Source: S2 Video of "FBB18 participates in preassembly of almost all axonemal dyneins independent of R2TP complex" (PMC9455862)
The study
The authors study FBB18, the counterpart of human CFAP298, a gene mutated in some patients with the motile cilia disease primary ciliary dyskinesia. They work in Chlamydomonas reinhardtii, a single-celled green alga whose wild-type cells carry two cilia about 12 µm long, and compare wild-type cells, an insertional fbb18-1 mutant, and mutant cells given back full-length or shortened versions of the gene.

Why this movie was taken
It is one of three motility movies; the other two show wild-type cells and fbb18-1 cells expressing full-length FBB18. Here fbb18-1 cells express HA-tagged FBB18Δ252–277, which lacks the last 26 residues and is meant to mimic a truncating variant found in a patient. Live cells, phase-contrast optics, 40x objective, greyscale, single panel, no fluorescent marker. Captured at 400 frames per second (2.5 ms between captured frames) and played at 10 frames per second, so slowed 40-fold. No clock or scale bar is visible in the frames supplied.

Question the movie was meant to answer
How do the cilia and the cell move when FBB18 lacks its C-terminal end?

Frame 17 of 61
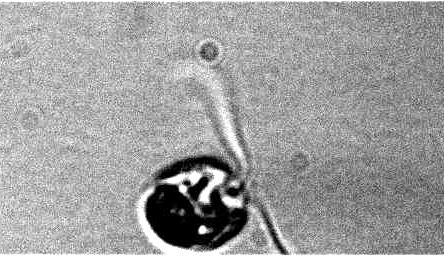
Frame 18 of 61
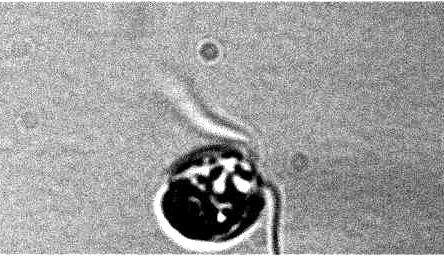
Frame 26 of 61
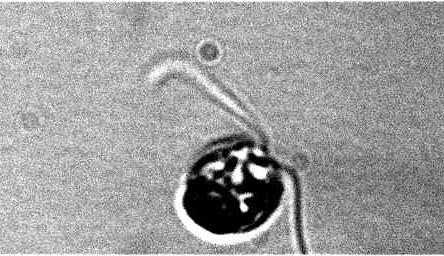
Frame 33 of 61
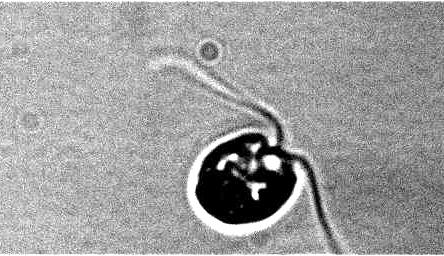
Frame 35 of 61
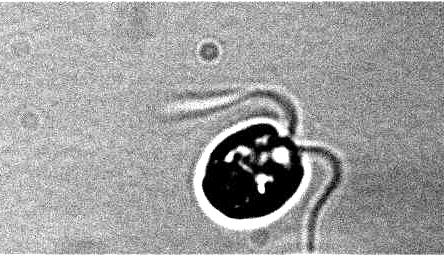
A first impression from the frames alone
The pair's phase creeps in one direction before the slip, then relocks with the original cilium in the lead. Seen: the second cilium leads at frames 13-14, 23-26 and 30. The pair is about level at frames 33-40. The visible cilium leads at frames 43-45, they are about half a cycle apart by frame 50, and by frames 56-61 the second leads again by a small, steady offset. The earlier notes treat the pre-slip changes as beat-to-beat scatter, but in order they look like a one-way drift that accelerates into a slip and ends near the starting offset. Known: coupled-oscillator models of Chlamydomonas cilia predict a preferred phase offset and noise-driven slips. Inference: this cell may have a stable locked state with the second cilium slightly ahead, and the slip may be preceded by a slow build-up over two to three beats. If this recurs, slips could be predicted in advance.

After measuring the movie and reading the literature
Cilia lose their stagger, then slip one beat
In one swimming alga with a shortened dynein-assembly protein, one cilium starts slightly behind its partner, draws level for two beats, gains about one extra beat and falls slightly behind again (one event in one cell), a sequence already described in normal algae.

What the claim most needs, many slips aligned in time and compared between strains, cannot be tested here: there is one slip in one cell. The part that could be tested, a one-way creep before it, was not established.

Chlamydomonas pulls itself along with two cilia that usually beat together. The first reader suggested that in this FBB18-truncated cell the phase between them creeps in one direction, accelerates into a slip and relocks with the original leader in front.

I tracked the proximal angle of each cilium and timed the power strokes. The slip is real. Between about frames 41 and 57 the upper cilium gains nearly one full beat. The lower keeps about 8 frames per beat, about 50 Hz at the stated rate and near the paper's plotted mean for this strain; the upper shortens to about 5.2, about 76 Hz. The lower starts its power stroke ahead by 1.0, 1.4, 0.4 and 0.2 frames in four beats; then the upper is ahead by 1.2; after the gained beat the lower leads by 1.4. Six re-trackings gave the same pattern.

Against a creep: the lead first grows, then drops mainly within one beat and stays near zero for two. A monotone decline has probability 0.16, the ordering gives p=0.17, end-of-stroke lags show no trend, and 0 of 12 jittered re-trackings were monotone. All 12 do show beats 3-4 less lagged than beats 1-2, but that is two beats against two. The final offset is not steady, shrinking from 0.19 to 0.08 cycle by frame 57. Frame spacing looks uneven (ratio 1.47, p=0.02); this affects both cilia alike and cannot produce the extra beat.

The proposed biology is already published for wild type. Wan and colleagues found a persistent lag with the cis cilium fractionally ahead at the start of recovery, slips as hops between stable states, and a faster mode in the trans cilium only. They write that slips "appear to be initiated by reduced cis-trans phase lag", and built a return map from more than 500 slips in 70 cells. Leptos and colleagues give the faster slip frequency. That the upper cilium here is trans is inference; no eyespot is visible.

The source paper's searched text, motility figures and reviewer responses report mean beat frequency and length, not slips. In the two control movies, one cell each looked in step by eye over 16 frames, too little to compare.

What remains is one ordinary-looking slip in a strain where my search found none described. Nothing here ties it to FBB18.

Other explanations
1. Beat-to-beat scatter before an abrupt slip, no build-up. For: 4 pre-slip beats, not monotone, p=0.17, no end-of-stroke trend. Against: beats 3-4 differ from 1-2 by more than tracking error, though tracking error is not biological scatter. About 0.5 for the pre-slip part; compatible with an ordinary slip.
2. Projection or focus makes the early lag look larger. For: the two largest early lags coincide with defocus and tilt. Against: a similar lag of 1.35 frames occurs after the slip in good focus (1 beat). About 0.2, early part only.
3. Frame-timing artefact. For: step asymmetry 1.47, p=0.02. Against: common to both cilia. Below 0.03.
4. Contact with the ringed particle near the upper tip. For: tip overlaps it from about frame 45. Against: phase already crossed zero at 39-41; the particle does not visibly move; overlaps at 24-25 and 31-32 gave no slip, although the cilium was then at another focus. About 0.05.
5. Effect peculiar to FBB18 truncation or DHC-alpha loss. Against: same sequence reported in wild type. No comparison of slip rates possible. About 0.05.

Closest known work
Nearest: PMC3973360 (opened, passages; figures known only from captions), Wan, Leptos & Goldstein 2014. Same: persistent lag, cis starting recovery fractionally ahead, largest in recovery; slips as noise-driven hops between potential wells; trans alone speeds up; return to the locked state; slips initiated by reduced lag; return map from more than 500 slips in 70 cells. Different: wild type, pipette-held, 1000-3000 fps, eyespot identified; here one slip in a free FBB18-truncated cell. Left as new: only that one slip was seen in this strain.
PMC7616080 (opened, passages), Leptos 2013: wild-type slip gains one cycle in a faster mode (about 59 to 82 Hz, ratio about 4/3); here about 50 to 76 Hz, ratio about 1.5, with uneven frame timing.
PMC11098555 (opened, passages), eLife 2024: noisy oscillator model in which a low-noise cis cilium keeps slips sparse; no pre-slip course in the passages read.
PMC7616081 (not opened; listing only): beat noise and recovery.

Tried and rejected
Automatic centroid and base finding failed while the cell was cut by the frame edge; base points were set by hand. A 28-px circle was too near the halo for the upper cilium after frame 40. The first snapping depended on hand guesses, so it was repeated with free peaks, three radii and jittered bases; these still start from the same guesses and are not blind. Coupling strength and intrinsic frequency difference were not fitted: one slip is too few. S1 and S3 were judged by eye only.

